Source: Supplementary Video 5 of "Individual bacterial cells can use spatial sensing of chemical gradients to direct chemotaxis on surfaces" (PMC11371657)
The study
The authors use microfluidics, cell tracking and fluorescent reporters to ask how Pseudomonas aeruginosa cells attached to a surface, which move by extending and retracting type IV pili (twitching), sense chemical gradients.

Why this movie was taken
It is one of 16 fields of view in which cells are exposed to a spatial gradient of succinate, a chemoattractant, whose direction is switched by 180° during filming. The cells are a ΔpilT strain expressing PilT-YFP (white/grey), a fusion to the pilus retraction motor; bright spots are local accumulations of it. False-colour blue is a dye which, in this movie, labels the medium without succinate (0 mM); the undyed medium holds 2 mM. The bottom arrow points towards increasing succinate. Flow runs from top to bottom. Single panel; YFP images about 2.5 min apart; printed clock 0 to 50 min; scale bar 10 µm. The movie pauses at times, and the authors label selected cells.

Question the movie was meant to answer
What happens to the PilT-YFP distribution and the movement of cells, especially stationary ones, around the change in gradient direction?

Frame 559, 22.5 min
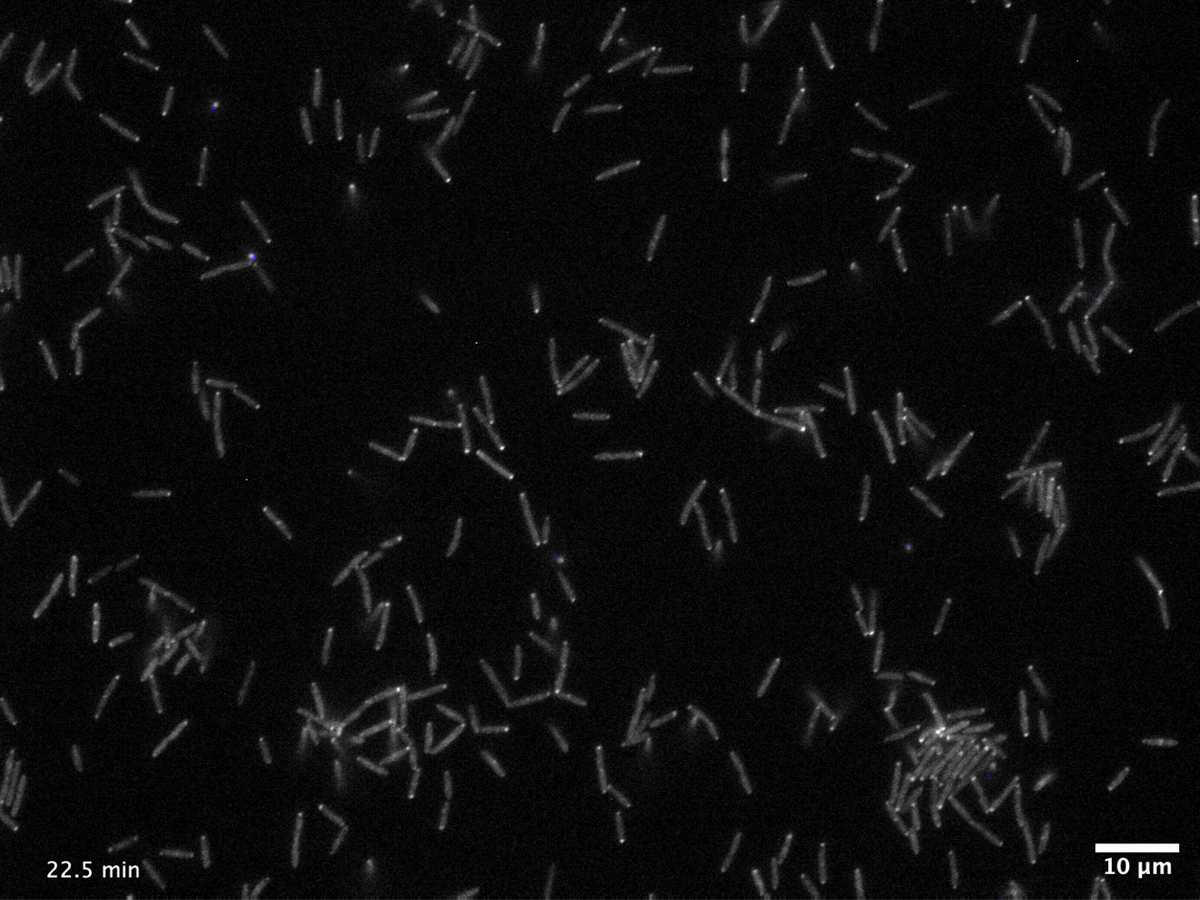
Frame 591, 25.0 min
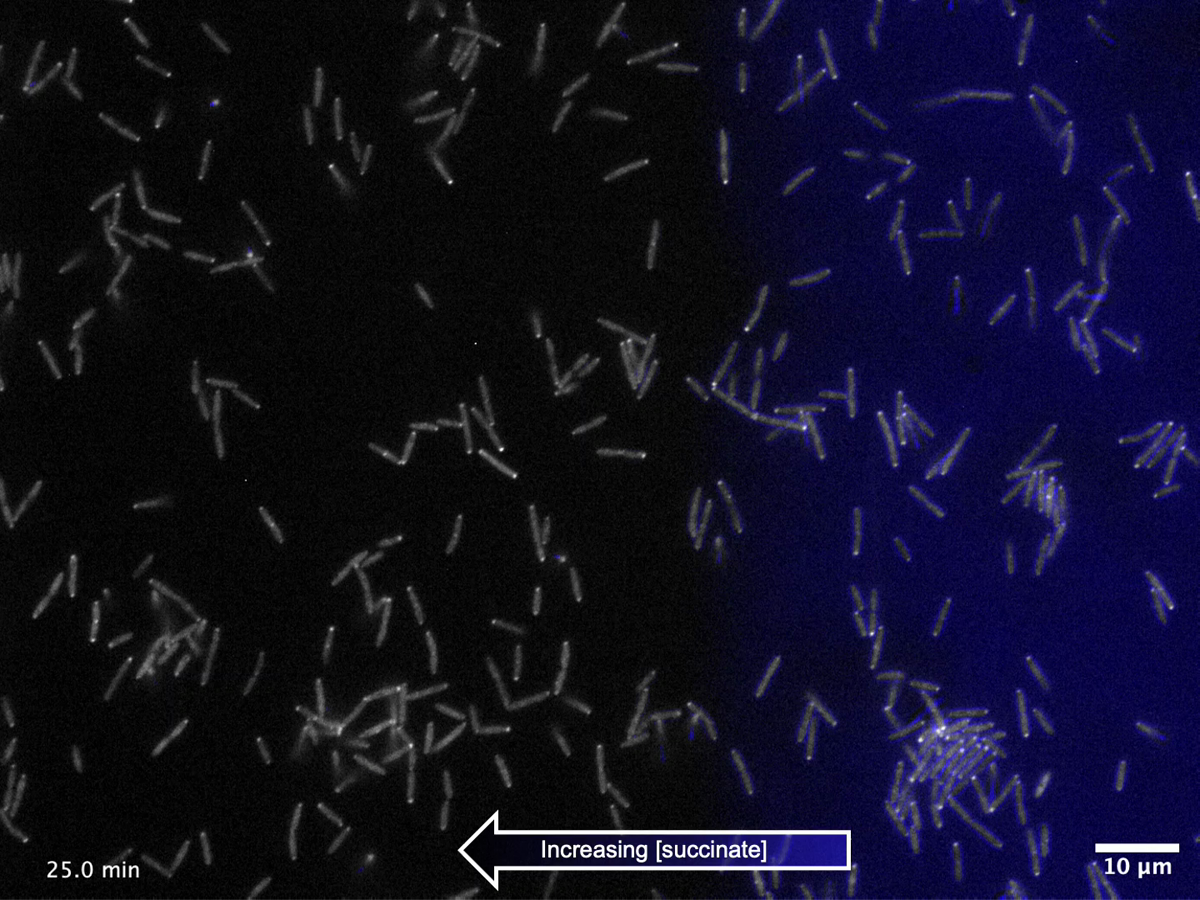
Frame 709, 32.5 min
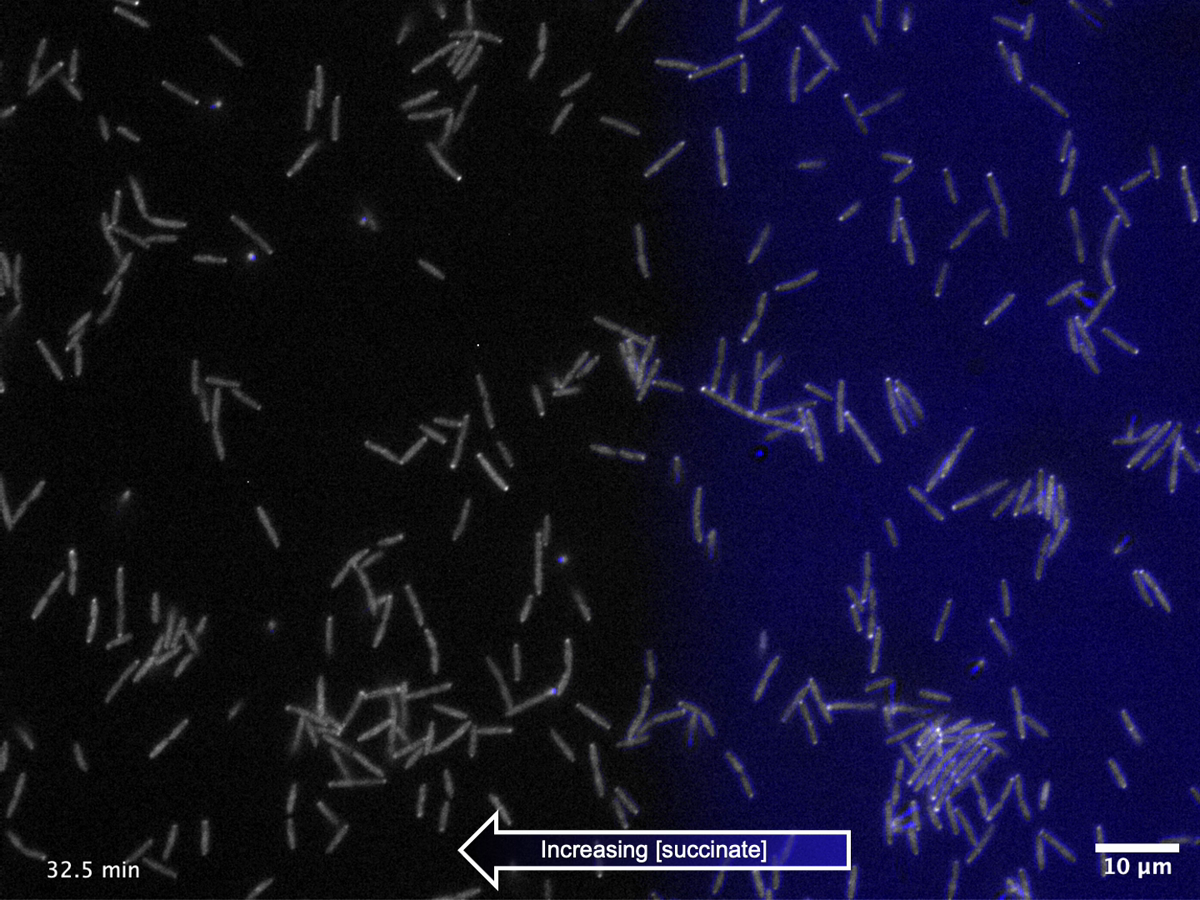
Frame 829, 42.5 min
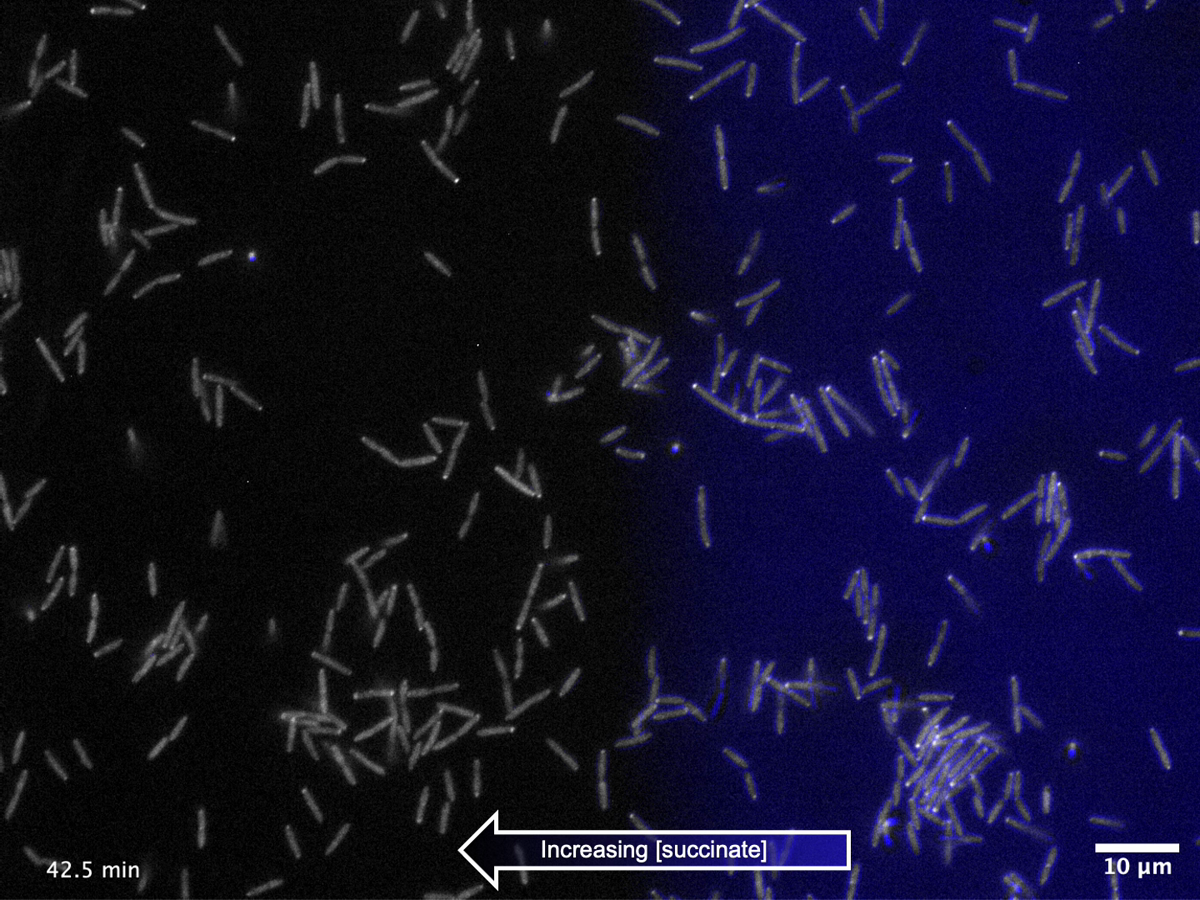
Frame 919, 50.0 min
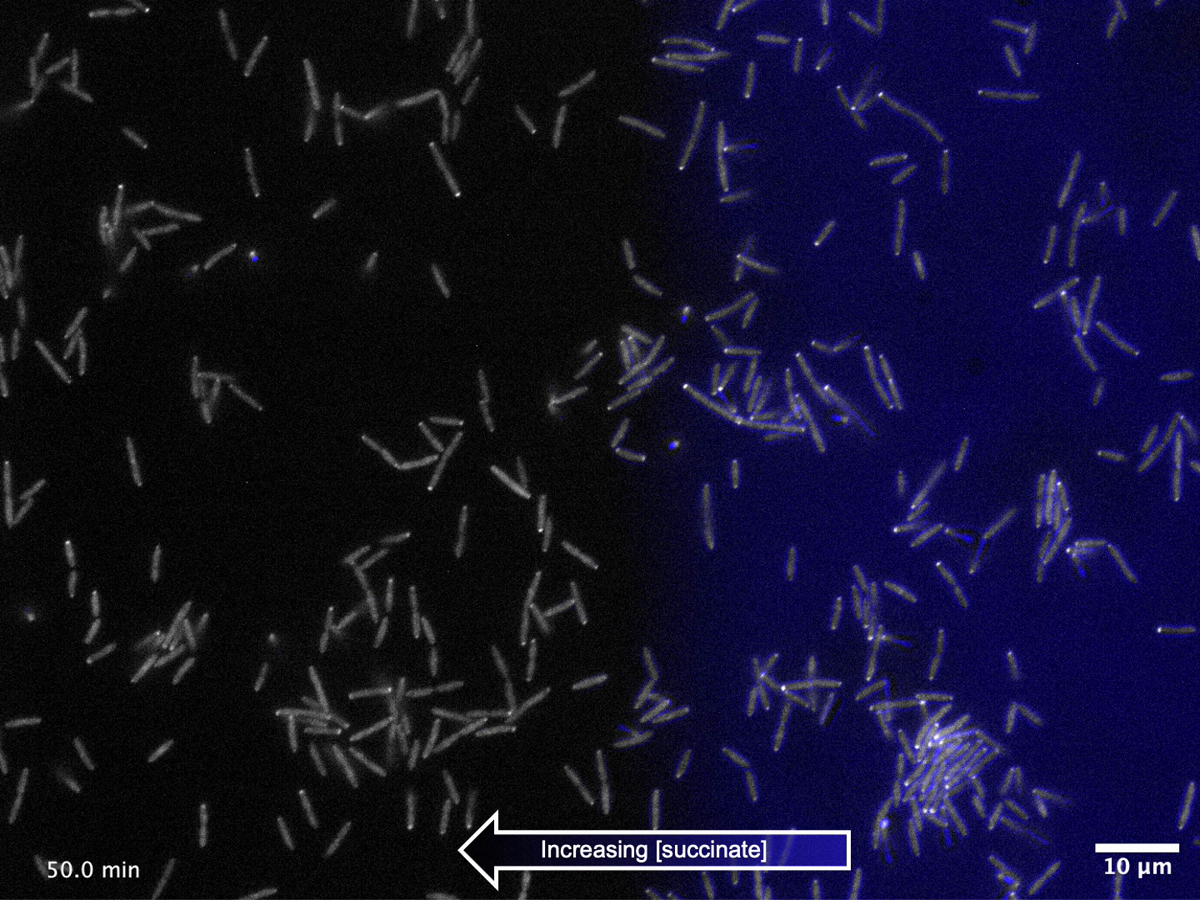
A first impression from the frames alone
After the reversal, succinate-poor cells turn up-gradient while cells at high succinate keep travelling down-gradient. My counts after 25 min are 11 rods up and 2 down the new gradient well inside the dye, but only 5 up and 16 down on the undyed side and in the fade. The wrong-way bias lasts up to 25 min, which seems long for simple persistence. Inference: sensing may saturate near 2 mM, falling succinate may be needed to trigger repolarisation, or a constant sideways bias from slightly oblique flow may dominate where the gradient is shallow. That last option would also have inflated the bias before the switch (24 against 5). Movement uniform across the field should not be assumed.

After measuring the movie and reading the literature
Cells in rich medium barely follow a flipped gradient
After the food gradient was flipped, crawling bacteria on the food-poor side mostly headed towards the food (74 of 91 movers in six movies), while those on the food-rich side showed no consistent preference (33 of 75) and went mainly the wrong way in only two of the six movies.

What is not settled comes first. These movies contain no uniform-succinate or non-piliated control, most wrong-way cells have no traceable history, and net travel down the gradient on the rich side appears in only 2 of 6 movies. The cause is therefore inference.

Pseudomonas aeruginosa crawls by pulling on pili at one pole; to turn back it must move that machinery to the other pole. When the succinate gradient flips, cells that were climbing it suddenly head the wrong way. The first reader saw cells on the newly poor side turn correctly while those on the rich side kept going down.

Tracking confirms this in Video 5: 17 of 19 movers go up on the poor side, 15 of 22 go down on the rich side (p=0.0003). The down majority alone is not significant (p=0.13), the contrast fades for displacements above 2 µm, and some tracks are weak when viewed.

In Videos 1, 4, 6, 10 and 13 the rich side is less up-biased than the poor side each time, but significantly only in Video 1; pooled, 57:15 against 26:27 (permutation p=0.007; 0.066 without Video 1). Net down-gradient travel repeats only in Video 1 (4:12); the other four give 22 up:15 down.

Weak correction at high succinate explains the shared part. In Videos 5 and 1 old headings may add to it: those zones were 13:3 and 7:2 up the old gradient beforehand. Seven rich-side down-movers could be traced through the flip: four already went that way, three had been still, none had turned; one visibly keeps its PilT spot on the same pole. Reversals of about 0.15-0.35 per cell per hour make 25 min of persistence ordinary, contrary to the first reader. Against carry-over as a rule, the five other movies were 28:10 up in the former poor zones yet 26:27 afterwards, and their rich side was 18:18 before the flip. Saturation alone fits those better.

Uniform sideways flow is unlikely in Video 5, where the two sides move oppositely at once and 13 of 15 wrong-way cells are brighter at the leading pole; in Video 6 only 3 of 7 are. Low concentration and recent fall cannot be separated.

The source paper, opened, already reports the core: 100:10 correct:incorrect repolarisations after a fall, 39:12 after a rise (ED Fig. 8), and poorer correction above 1 mM (ED Fig. 9). Left as new is only the heading count of moving cells. The decisive test would be the authors' 8-s brightfield tracks of cells moving at the flip.

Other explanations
1) Uniform sideways push by oblique flow: about 5% for V5. Needs a passive-particle control, which is not available. Against: in V5 the two sides move in opposite lab directions at once; wrong-way is right in V5 and left in V1; wrong-way cells are brighter at the leading pole in 13/15 (V5) and 9/12 (V1). Not clean: in V6 only 3/7 down-movers were, and in V5 only 3/7 rich-side up-movers.
2) Saturation alone, with random headings and no carry-over: about 40%. Best fit to the five other movies (18:18 before, 26:27 after); does not explain the V5/V1 down excess (11:27), which could be chance plus field differences.
3) Falling succinate as the trigger rather than low concentration: not separable here, as the poor side is always the side that saw the fall. The paper's steady-gradient ED Fig. 9 shows low concentration suffices.
4) Shallow gradient far from the interface: insufficient in V5, where cells over 15 µm out go 14:2 up on the poor side and 4:12 on the rich side. Near the interface in V5 the rich side is 3:3, too few to judge. Pooled over V5, V1, V4, V10, V13 the near rich side is 10:5 up and the far rich side 15:30, so gradient steepness may matter on the rich side.
5) Tracking artefact: may inflate n; would not give opposite signs on two sides.

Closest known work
Nearest, opened: PMC11371657 (the source). Same: same movies, weaker correction at high succinate. Different: it counts repolarisation in stationary cells (ED 8) and reversals in steady gradients (ED 9). Left as new: only the count of headings of moving cells per side after the flip, and a handful of traced carry-over cells.
PMC12632253 (Pil-Chp review; passages opened): describes succinate twitching chemotaxis and spatial sensing; no side-dependent wrong-way run in the passages read.
Not opened, search openings only: PMC9734745 (twitching in antibiotic gradients), PMC10519157 (PilG/PilH polarity). The earlier alternating-gradient study cited as ref. 33 could not be read (one attempt at an id), so whether it already splits cells by concentration is unchecked.

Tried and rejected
Uniform oblique flow within V5: rejected by opposite simultaneous directions. Stage drift: measured and removed. Distance from the interface as the sole cause in V5: rejected. General movement down-gradient at high succinate: not found (rich side before the flip 11:4 in V5, 18:18 in five others). Carry-over as a general rule: not supported by the five others. Larger displacements in the others do lean down on the rich side (over 2 µm 5:12, over 3 µm 1:8 in V1, V4, V10, V13), but V1 supplies 9 and 6 of those down-movers. The labelled 20-min pause image was left out. The first isolation filter was too strict and was loosened. In V4 and V10 one image interval came out double length and was left unresolved; it affects timing, not direction.

